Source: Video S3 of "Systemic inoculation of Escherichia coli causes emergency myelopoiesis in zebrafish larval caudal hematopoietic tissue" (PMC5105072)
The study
The authors inject Dsred-labelled E. coli into the bloodstream of zebrafish larvae at 2 days post-fertilization and follow blood cells in the caudal hematopoietic tissue (CHT), a transient blood-forming site in the tail between the caudal artery and the caudal vein.

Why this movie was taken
It appears to be the uninfected control (probably PBS-injected) for a matching movie of an infected larva; the file's caption does not say so, and this is inferred from the text. The line is Tg(lyz:eGFP), in which neutrophils are green; the grey background appears to be transmitted light. Single panel, live confocal time-lapse (20x objective) of an anaesthetised larva mounted in agarose. Imaging probably starts at 1 day after injection, with an image about every 5 min. The printed clock runs from 00:00 to 11:04, read as hours:minutes. Scale bar probably 20 µm, as in the related figure.

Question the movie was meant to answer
How do lyz-GFP+ cells in the CHT behave over this period without infection, including their number, brightness and any divisions?

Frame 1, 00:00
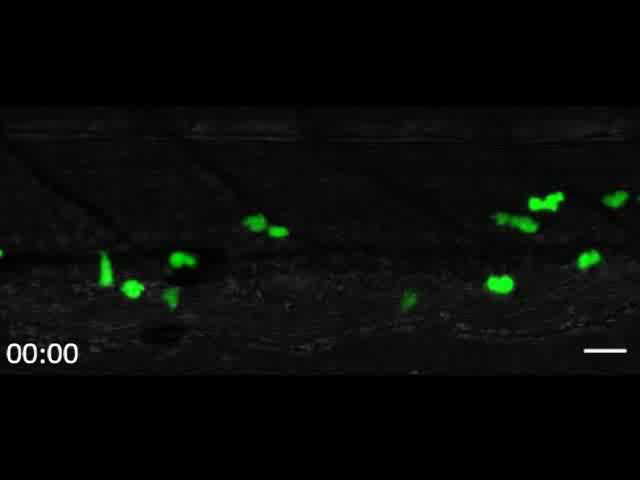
The caudal hematopoietic tissue is the larva's interim blood-forming organ, a mesh of venous vessels, stromal cells and macrophages between the caudal artery and caudal vein. Stem and progenitor cells lodge there, divide and yield myeloid cells, including neutrophils that stay as a local reserve or leave to patrol. The lysozyme C promoter switches on as cells commit to the myeloid path, so GFP reports mainly neutrophils and their later precursors, though lyz lines can also mark some macrophages; earlier progenitors remain unseen. In infection, neutrophils are consumed and the tissue may step up production. This probable control asks how much supply, movement and division occur without that demand.

At the start the reserve is sparse: roughly a dozen or so lyz-GFP+ cells are scattered along the tail, with no dense cluster. Some sit in the ventral tissue, while others lie more dorsally, over the muscle segments, probably as patrolling cells outside the niche. Elongated and rounded forms suggest that some are crawling and others resting. GFP differs between cells, which may reflect maturity, although depth also matters. Several two-lobed shapes could be touching neighbours, one constricted migrating cell or a division; a single frame cannot decide.

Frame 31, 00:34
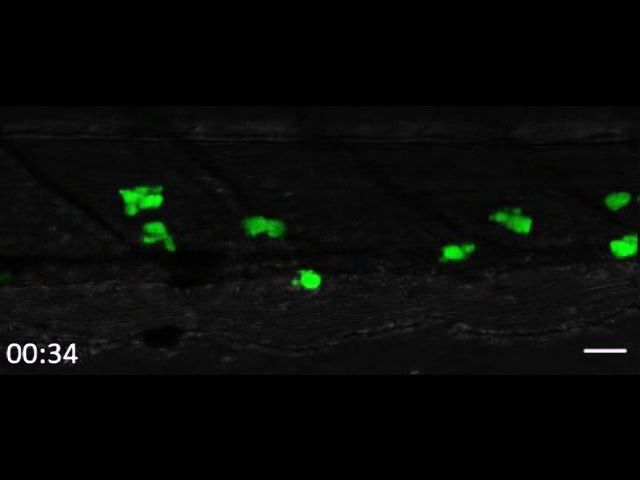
Without infection, the neutrophil population already splits into rovers and residents. The rovers, mostly bright cells that began in or near the ventral tissue, change place and shape between images. They stretch, send out a protrusion and round up again, as in actin-driven amoeboid crawling. Near the left end, bright cells appear progressively farther dorsally until they lie over the muscle, advancing at roughly 3 µm/min if the scale bar is 20 µm. Identities are uncertain because cells cross paths between images.

The residents, a close pair and two dimmer sites over the muscle, only ruffle in place. This corrects my earlier guess that dorsal cells are mainly patrollers. They may be adherent, or some may be lyz-labelled macrophages.

Slightly fewer separate bodies remain and the ventral tissue is nearly empty, but cells overlap and cross the field edges, so this shows redistribution rather than loss. Two-lobed shapes form and resolve as cells crawl; I see no convincing division.

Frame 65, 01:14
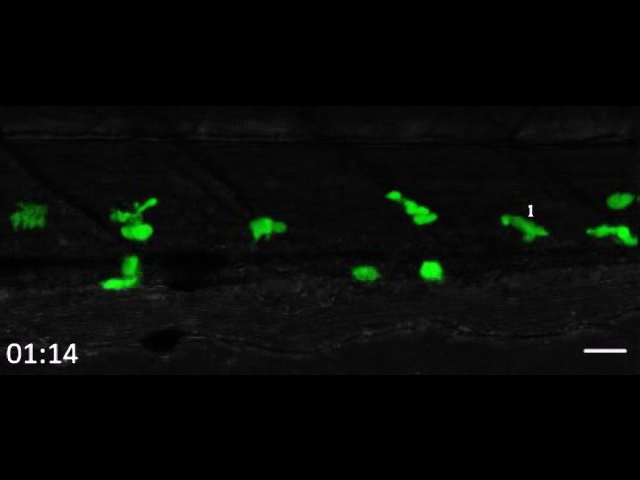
The rovers keep surveying the tissue without gathering anywhere, and their traffic now runs both ways across the border between muscle and CHT. That corrects my earlier impression of a mainly dorsal drift. A dimmer cell leaves the muscle ventrally. A bright one appears to dip into the CHT, stretch up to touch the two-lobed resident, then crawl off. Another presses against the dim resident now marked 1 and leaves within about 15 minutes. A rover skirting the ventral tissue covers roughly 6 µm/min at its fastest, then slows and rounds up. Such stop-and-go wandering with brief contacts probably reflects patrol without a strong chemotactic cue.

The residents hold their places while changing outline, so they are alive and probably adherent. Cell 1, presumably tagged by the authors for following, is elongated but undivided.

About a dozen bodies are now visible, up slightly. Entry from the field edges and separation of overlapping cells can explain this; I see no division. The comb-like cell probably moved during scanning.

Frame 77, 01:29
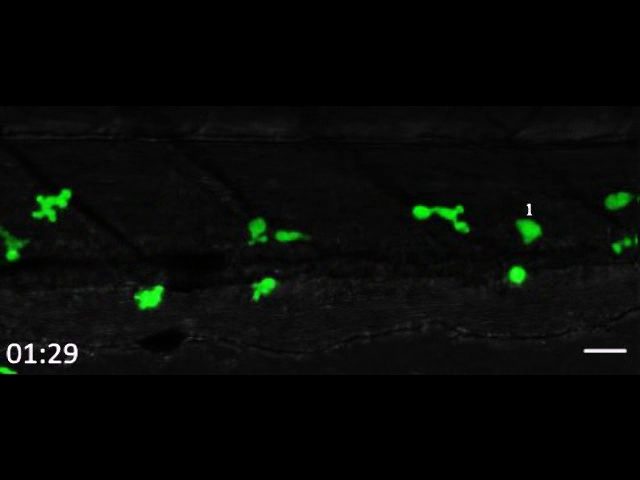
The marked resident, cell 1, changes state: it stays elongated and adherent through 01:24, then within one image interval draws itself into a compact, apparently brighter wedge in place. Retraction concentrates GFP into a smaller area, so the brightness need not mean more lyz expression. Rounding can precede mitosis, but rovers also round when they pause, so this is only a candidate; I see no cleavage. A rover stops just ventral to it without visible contact.

The resident pair now parts into two bodies, one trailing a tail. They had remained paired since early in the movie and no rounded mother preceded the split, so neighbours or older sisters letting go seems likelier than a new division.

Two ventral rovers leave in opposite directions, one at roughly 7 µm/min before pausing, again arguing against a shared attractant. Another extends several short protrusions over the muscle, probably sampling directions. Edge traffic still makes the count unreliable as evidence of production.

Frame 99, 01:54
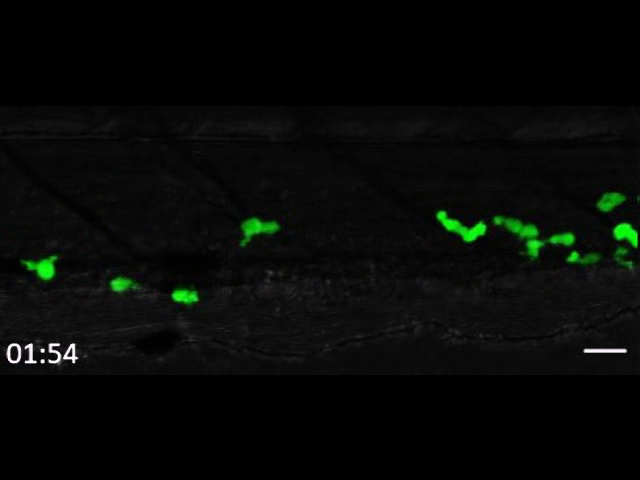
Cell 1 very probably divides, so the local lyz-GFP+ population can renew itself without infection. The wedge becomes a smooth sphere by 01:34 and holds that shape at 01:39, as expected when cortical tension rounds a cell for mitosis. By 01:44 two similarly bright lobes, tagged 1a and 1b, replace it, and they then flatten and elongate. This upgrades my earlier candidate, although chromosomes are unlabelled. Mature neutrophils are generally post-mitotic, so cell 1 is probably a myeloid precursor or a lyz-labelled macrophage. Both daughters inherit GFP, and their dimmer look may simply reflect spreading.

A ventral rover offers the contrast: it turns dumbbell-shaped at 01:34, then becomes one body again by 01:39, consistent with crawling. The resident pair regains contact, supporting separate neighbours.

A dorsal rover apparently crawls back to the CHT border, at roughly 6 µm/min. By 01:54 other cells crowd near the probable daughters, whose tags are gone; attraction or chance traffic could explain this.

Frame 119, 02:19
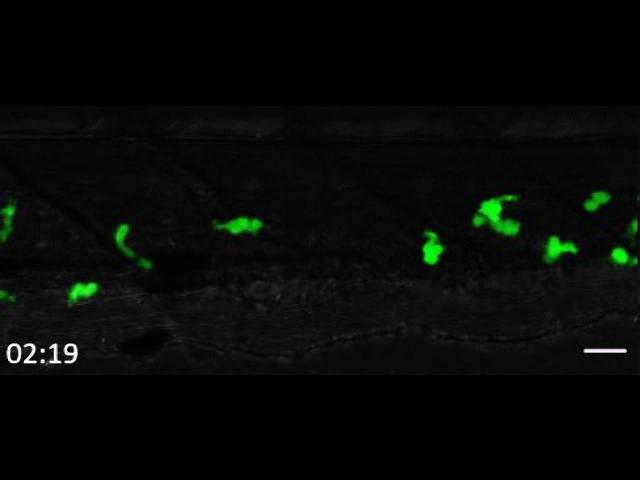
The gathering around the probable division site is transient: within 5–10 minutes most of its members have moved off or reached the field edge. That weakens local attraction as its cause and favours chance traffic. The dim, elongated body left at the site follows directly from the tagged pair and still holds all of cell 1's GFP, within about 10% of the level before rounding. So neither daughter has left: they probably lie end to end in contact. No clear waist separates them at 01:59–02:04, though, so a cell that only rounded up and spread again is not excluded.

Two rovers meet this resident in turn. The first touches its end at 02:04, keeps contact through 02:09, then withdraws ventrally by 02:14 on a long, thin process and rounds up. Another crawls in over the muscle at about 4 µm/min and overlaps the resident by 02:19. This resembles brief patrol contact, but overlap in depth could mimic touch.

Elsewhere, a rover stretches from muscle to the CHT border, perhaps squeezing through a confined path. Two small ventral bodies at 01:59 are followed by one at 02:04, so constriction or overlap is likelier than division. The dorsal two-lobed resident never separates, and I see no second convincing mitosis.

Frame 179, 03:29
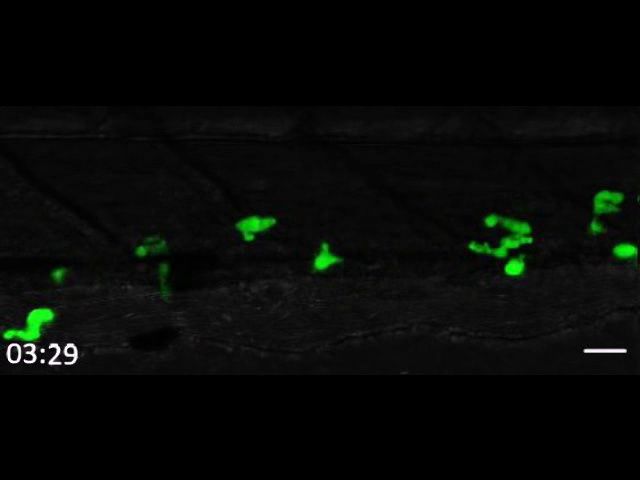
Patrol now looks like repeated excursions: rovers leave an adherent resident and others, or the same ones, come back. The rover overlapping the dim resident over the muscle at 02:19 has pulled off by 02:29, leaving that resident in place. Two bright rovers then move away along the muscle–CHT border at roughly 2–4 µm/min, stretched behind a blunt front as in amoeboid crawling; one still reaches back to the resident with a thin process at 02:49. By 03:19 an elongated visitor lies along the resident's ventral side, and by 03:24 it is gone. The 03:29 image shows an elongated visitor again with a rounded one just ventral to it, but cells and tissue match 03:24 unusually poorly there, so the image may be out of sequence and this visit is not securely dated. Renewed visits make a weak, short-range attraction possible, though chance still suffices.

From 02:34 the resident is a chain of two or three beads; these could be cell 1's daughters end to end or one constricted cell. The more dorsal two-lobed resident briefly brightens at 02:29 as a nearby rover disappears, so overlap is likelier than mitotic rounding.

Elsewhere, one or two touching bright rovers push deeper into the ventral CHT. About ten or eleven bodies remain, with no second convincing division: redistribution without visible net production.

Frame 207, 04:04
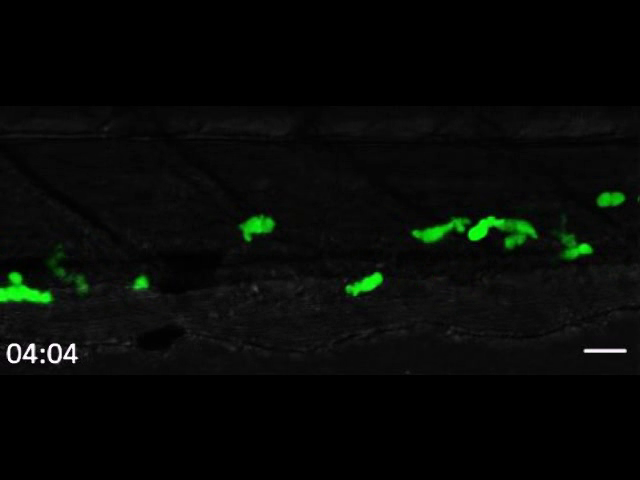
The residents keep their posts while rovers come and go, so the dim resident over the muscle behaves as a repeated contact site. At 03:34 no visitor lies against it. The 03:39 image is the 03:29 image shown again, and its tissue and cell paths fit better after 03:34 than before. So the visit by an elongated rover, with a rounded one beside it, probably happened around 03:39 and was over by 03:44. A rover beside the resident at 03:44 reaches it by 03:49, pulls back by 03:54, and at 03:59–04:04 one bright rover touches it again, with another just behind. Repeated visits keep weak short-range attraction or a shared tissue path possible, without proving either. By 03:54 the resident's chain of beads has folded into two side-by-side arms joined at one end.

A rover at the muscle–CHT border shows the crawling sequence: it sends out a long, thin process by 03:44, and its body shifts toward it over the next 10 minutes at about 2 µm/min, consistent with a protrusion gaining grip before the rear follows.

The far dorsal resident looks compact from 03:44, then clearly two-lobed at 04:04. It had lobes before, so division is only a candidate. Cells crowd briefly at the left edge, but traffic and overlap suffice; the count shows no clear production.

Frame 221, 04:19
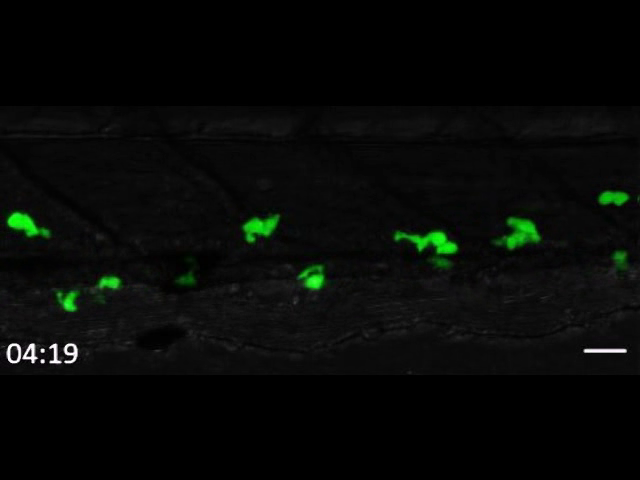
The residents hold and the rovers move on, so contact at the dim resident over the muscle again proves brief. The bright rover touching it at 04:04 lets go by 04:09 and moves alongside the rover behind it; by 04:19 the two lie overlapped. The resident keeps its place and its lobes, so the rovers leave without any lasting visible effect on it.

At the left edge, a bright cell apparently climbs from the CHT onto the muscle at about 3 µm/min. It is drawn out like a dumbbell at 04:09, then compact at 04:14, consistent with a body squeezing forward rather than dividing. A ventral rover crawls at a similar speed, rounds up at 04:14, then extends a curved process by 04:19, so this rounding was a pause.

The far dorsal resident loses its waist at 04:14 and regains it by 04:19, weakening my division candidate. Near the left CHT border, two bodies become three, but an arrival from depth fits as well as a split, and no mitotic sphere came first.

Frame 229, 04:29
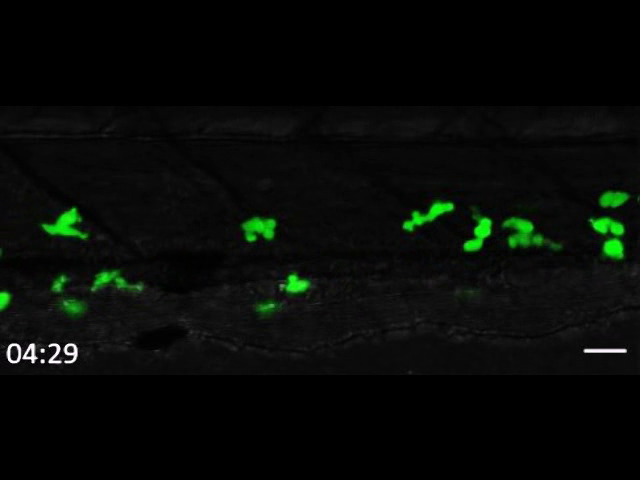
The overlapping rovers separate and take different paths, so their contact did not bind them or set a common heading. By 04:24 one extends a process roughly 15 µm long toward the dim resident over the muscle, and by 04:29 its body lies along that route, as expected when a protrusion gains grip and the rear follows. It stops just short of the resident, while its partner stretches out more dorsally. The resident holds its place and its lobes, so renewed approach still fits weak attraction or chance.

More bodies are now visible, perhaps fourteen against about eleven, but recruitment explains this better than division. At the right edge a bright cell appears by 04:24 beside a dim one, which then brightens, probably by rising into focus. Near the left end a dim CHT cell apparently crawls at about 4 µm/min to join the ventral group. A faint body also appears below the mid-field ventral rover; a split is possible, but no mitotic sphere preceded it.

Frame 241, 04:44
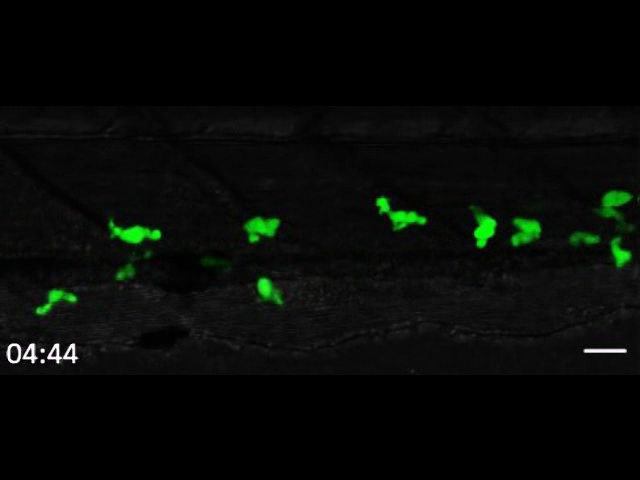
The increase in cell number proves temporary, because rovers regroup and disperse rather than add up. In the left CHT, the small cluster thins within 5–10 minutes. Dim bodies appear toward the muscle border, near a dark patch that is probably pigment, so shading or depth can hide cells without their being lost.

The mid-field ventral rover argues against the split I considered. By 04:34 it is a round ball tied to a small bulb by a thin stalk, but by 04:39 it is one elongated body, consistent with a crawling cell pulling in a process or its rear.

Over the muscle, the left rover runs at 4–5 µm/min until 04:39, then apparently turns back at roughly 3 µm/min, as expected without a steady guiding cue. The rover that approached the two-lobed resident stalls short of it and contracts, while its former partner moves farther away. A dim body separates from that resident, but both lobes remain, so a departing visitor fits better than daughters parting. The far dorsal resident only reshapes.

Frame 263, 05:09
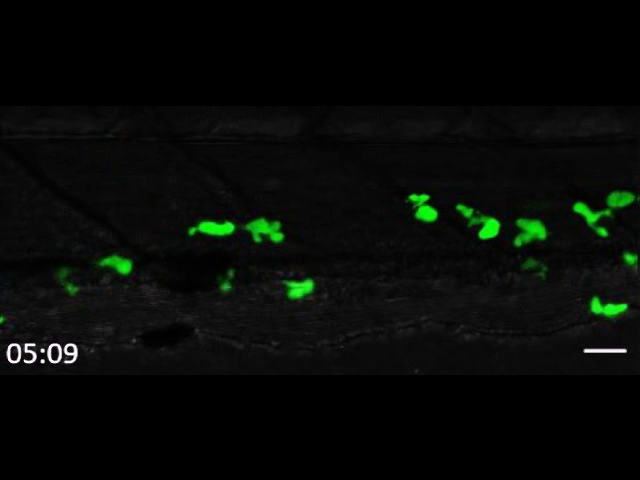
Rovers switch direction without leaving patrol, so leading edges are repeatedly rebuilt, probably as Rac-driven actin polymerisation shifts around the cell. The clearest case is at the left CHT border. A cell there extends a thin process toward the muscle at 04:59–05:04, and by 05:09 a bright body lies along that route, about 5 µm/min away and just short of the left resident. Two rovers were nearby beforehand, so its origin is uncertain.

The rover beside the two-lobed resident stays put but swaps its protrusion: toward the resident at 04:54–04:59, away by 05:04. Contact alone does not fix its polarity.

Near the far dorsal resident, a dim branched cell brightens and becomes a smooth oval at 04:59–05:04, then spreads again as one body. This was a pause, or a change in depth, rather than division.

A right-edge rover re-enters the ventral CHT at 2–3 µm/min, so the niche still receives returning cells. A round cell high over the muscle appears only at 05:04, possibly carried by blood flow.

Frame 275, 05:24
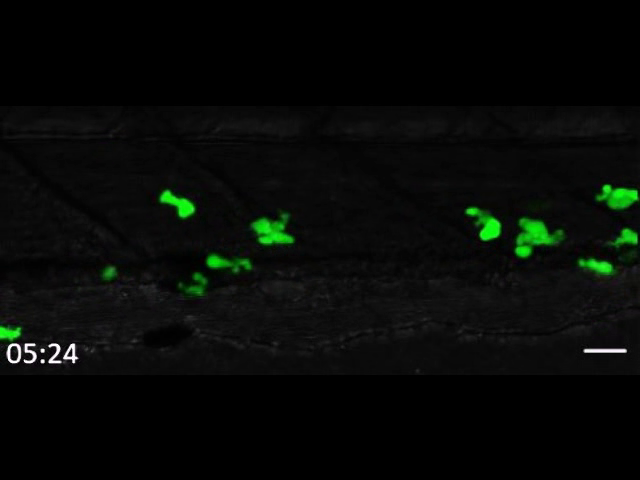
Residents and rovers now differ most clearly in how they use contact: rovers pass between stationary cells, while residents stay and only reshape. One bright rover leaves its post over the muscle, curves around the bright rover that has been paused beside the two-lobed resident by 05:14, then lies against that resident, now branched and occupying the place where cell 1 was, at 05:19–05:24, travelling about 5 µm/min. Brief serial contact fits patrol, though overlap in depth could mimic touch. The left rover turns from its resident and crawls dorsally at about 2 µm/min.

At the CHT border, a cell stretches around the pigment patch by 05:14, probably following a confined path, while a ventral rover rounds up and approaches from the other side. They meet a dim cell at 05:19. Three bodies enter this cluster and three are present there, so the rounding needs no division. The left resident shows a broad, faint extension toward them that is gone by 05:24, perhaps a transient lamella or a passing cell.

The right-edge rover's return to the ventral CHT was brief: by 05:24 it has apparently climbed back to the muscle border.

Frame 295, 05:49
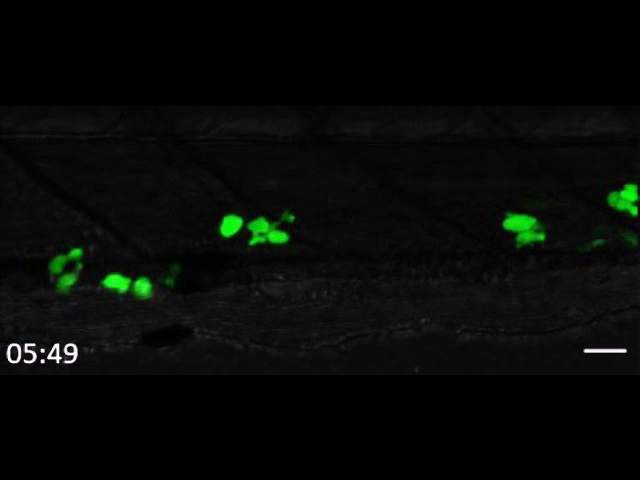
Patrol continues, and the rovers gather for a time at the left CHT border. The group around the pigment patch disperses by 05:29. Cells apparently arriving from the patch and from the ventral left edge then meet further left, at up to about 5 µm/min. The streaks at 05:34 probably reflect motion during scanning, so I draw no speeds from them. The bright pair at 05:49 already overlapped as two bodies at 05:44, so an encounter fits better than division.

Over the muscle, the bright rover paused near the branched resident shows a reversal of polarity. It sends a thin process about 15 µm away at 05:34, yet by 05:44 an arch links it to the resident, and by 05:49 its body lies there. It had halted just short of this resident at 04:29, so it waited more than an hour before moving again: staying in one place for that long does not by itself mark a cell as an anchored resident.

The left rover returns to its resident and becomes a smooth oval, more likely pausing than entering mitosis. At the right edge, bright cells fade or leave, so the count still shows no production.

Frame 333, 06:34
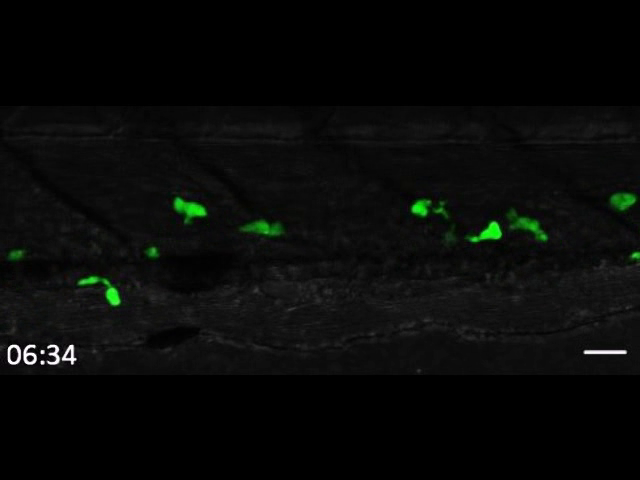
Patrol again takes the form of departure and return, and even long-paused cells rejoin it. The oval beside the left resident stretches into one crawling body by 06:04, confirming a pause rather than mitosis. A similar bright cell touches that resident at 06:24 and another lies dorsally by 06:34. If it is one cell, it covers each leg at roughly 1–2 µm/min. From 06:09 the GFP-bright area falls by about a third within one image while the tissue background brightens, so a change of focus or settings, not lost lyz expression, explains why the left resident looks thinner and dimmer. It stays at its post, and its merged look at 06:34 says little about whether it is one cell or two.

By the branched resident, a newcomer crawls in along the muscle by 06:24 as the group sends a long process the opposite way. By 06:34 a bright body lies farther along that route, probably the long-paused neighbour leaving, while the resident remains. Three bodies therefore need no division.

In the left CHT the gathering disperses. A dumbbell at 06:24 precedes two unequal parts joined by a thin stalk, more like a stretched crawler than cytokinesis, since no sphere was seen. About ten bodies remain.

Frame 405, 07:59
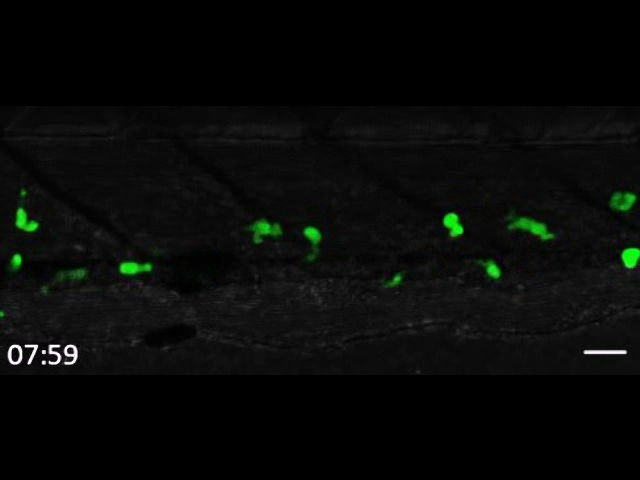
The rovers descend into the CHT and climb back out, while residents remodel without giving ground. The rover beside the left resident lets go after 06:44 and apparently crawls ventrally to the pigment patch by 07:29. The right-edge rover probably enters the CHT at about 1.5 µm/min. By 07:29 two rounded cells lie side by side there, joined by a dim arch, but both were already separate at 07:14, so they converged rather than divided. The group breaks up by 07:59.

The branched resident, which still occupies cell 1's place, appears as two parallel strips at 06:49–07:04 and again at 07:24–07:29, then is one spindle by 07:59. No rounding precedes this, so it is not a new division; the strips may be cell 1's two daughters lying side by side, although separate arms of one cell or an overlapping neighbour would look alike. The far dorsal resident never moves, and dark gaps now break its GFP. Soluble GFP usually enters the nucleus, so vacuoles are the likelier cause, which would hint at a macrophage and could explain its earlier "lobes".

About thirteen bodies are visible against ten, several at the edges, so immigration probably suffices. The new two-lobed cell over the muscle is only a division candidate.

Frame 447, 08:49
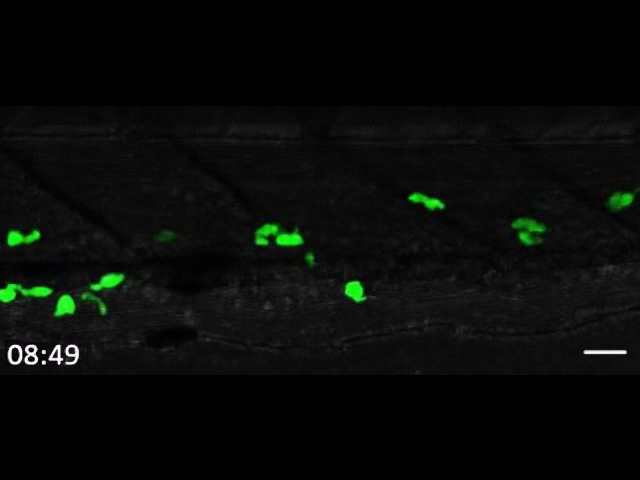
Without infection, the rovers enter the CHT again: four or five lyz-GFP+ bodies, mostly bright, now lie in its left end, where at 08:39 only faint ones showed. That is too fast for new GFP synthesis, so arrival from the edge or from depth fits better. One probably came from the pigment patch at about 2 µm/min. A cell had apparently dimmed entering that patch at 08:14–08:24 and a bright one emerged by 08:29, supporting shading. No mitotic sphere preceded the gathering, and the total stays near thirteen.

The two-lobed division candidate over the muscle becomes one body by 08:04 and then crawls, so it did not divide. A ventral rover travels left along the CHT, trailing a curved process at 08:29, and is rounded by 08:49, probably pausing.

Beside the left resident, a rover stays from 08:19 to 08:49, so contacts are not always brief; adhesion could be holding it. The branched and far dorsal residents only reshape.

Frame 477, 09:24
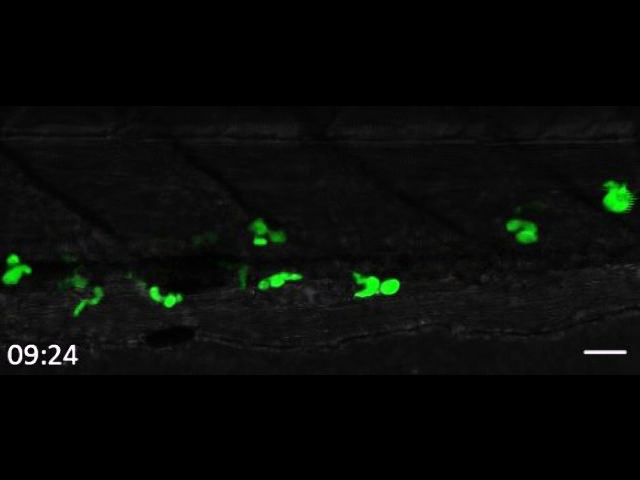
The rovers break up their CHT gathering as fast as they formed it, so it was transit rather than growth of a local reserve. They string out along the muscle border by 08:54 and crowd toward the pigment patch by 09:04. By 09:19 only a few scattered bodies remain, some dim at the patch, where shading or depth could hide others.

The clearest journey is a descent: a rover over the muscle holds still until 08:59, then crawls into the CHT at roughly 4, later 2 µm/min, and meets the mid-field ventral rover by 09:19. The pair at 09:24 therefore arose by convergence, not division. A small dim cell also enters the CHT and brightens, probably by rising into focus.

The left resident stays after its large bright companion apparently departs by 09:14, so that contact was long but reversible. What remains is two dim rounded bodies, fitting the pair seen at the start, with a small bright body just ventral that may be part of the companion or another cell. At the right edge, a cell becomes large and bright; overlap with an arrival is likelier than mitotic rounding. About twelve bodies remain, with no clear production.

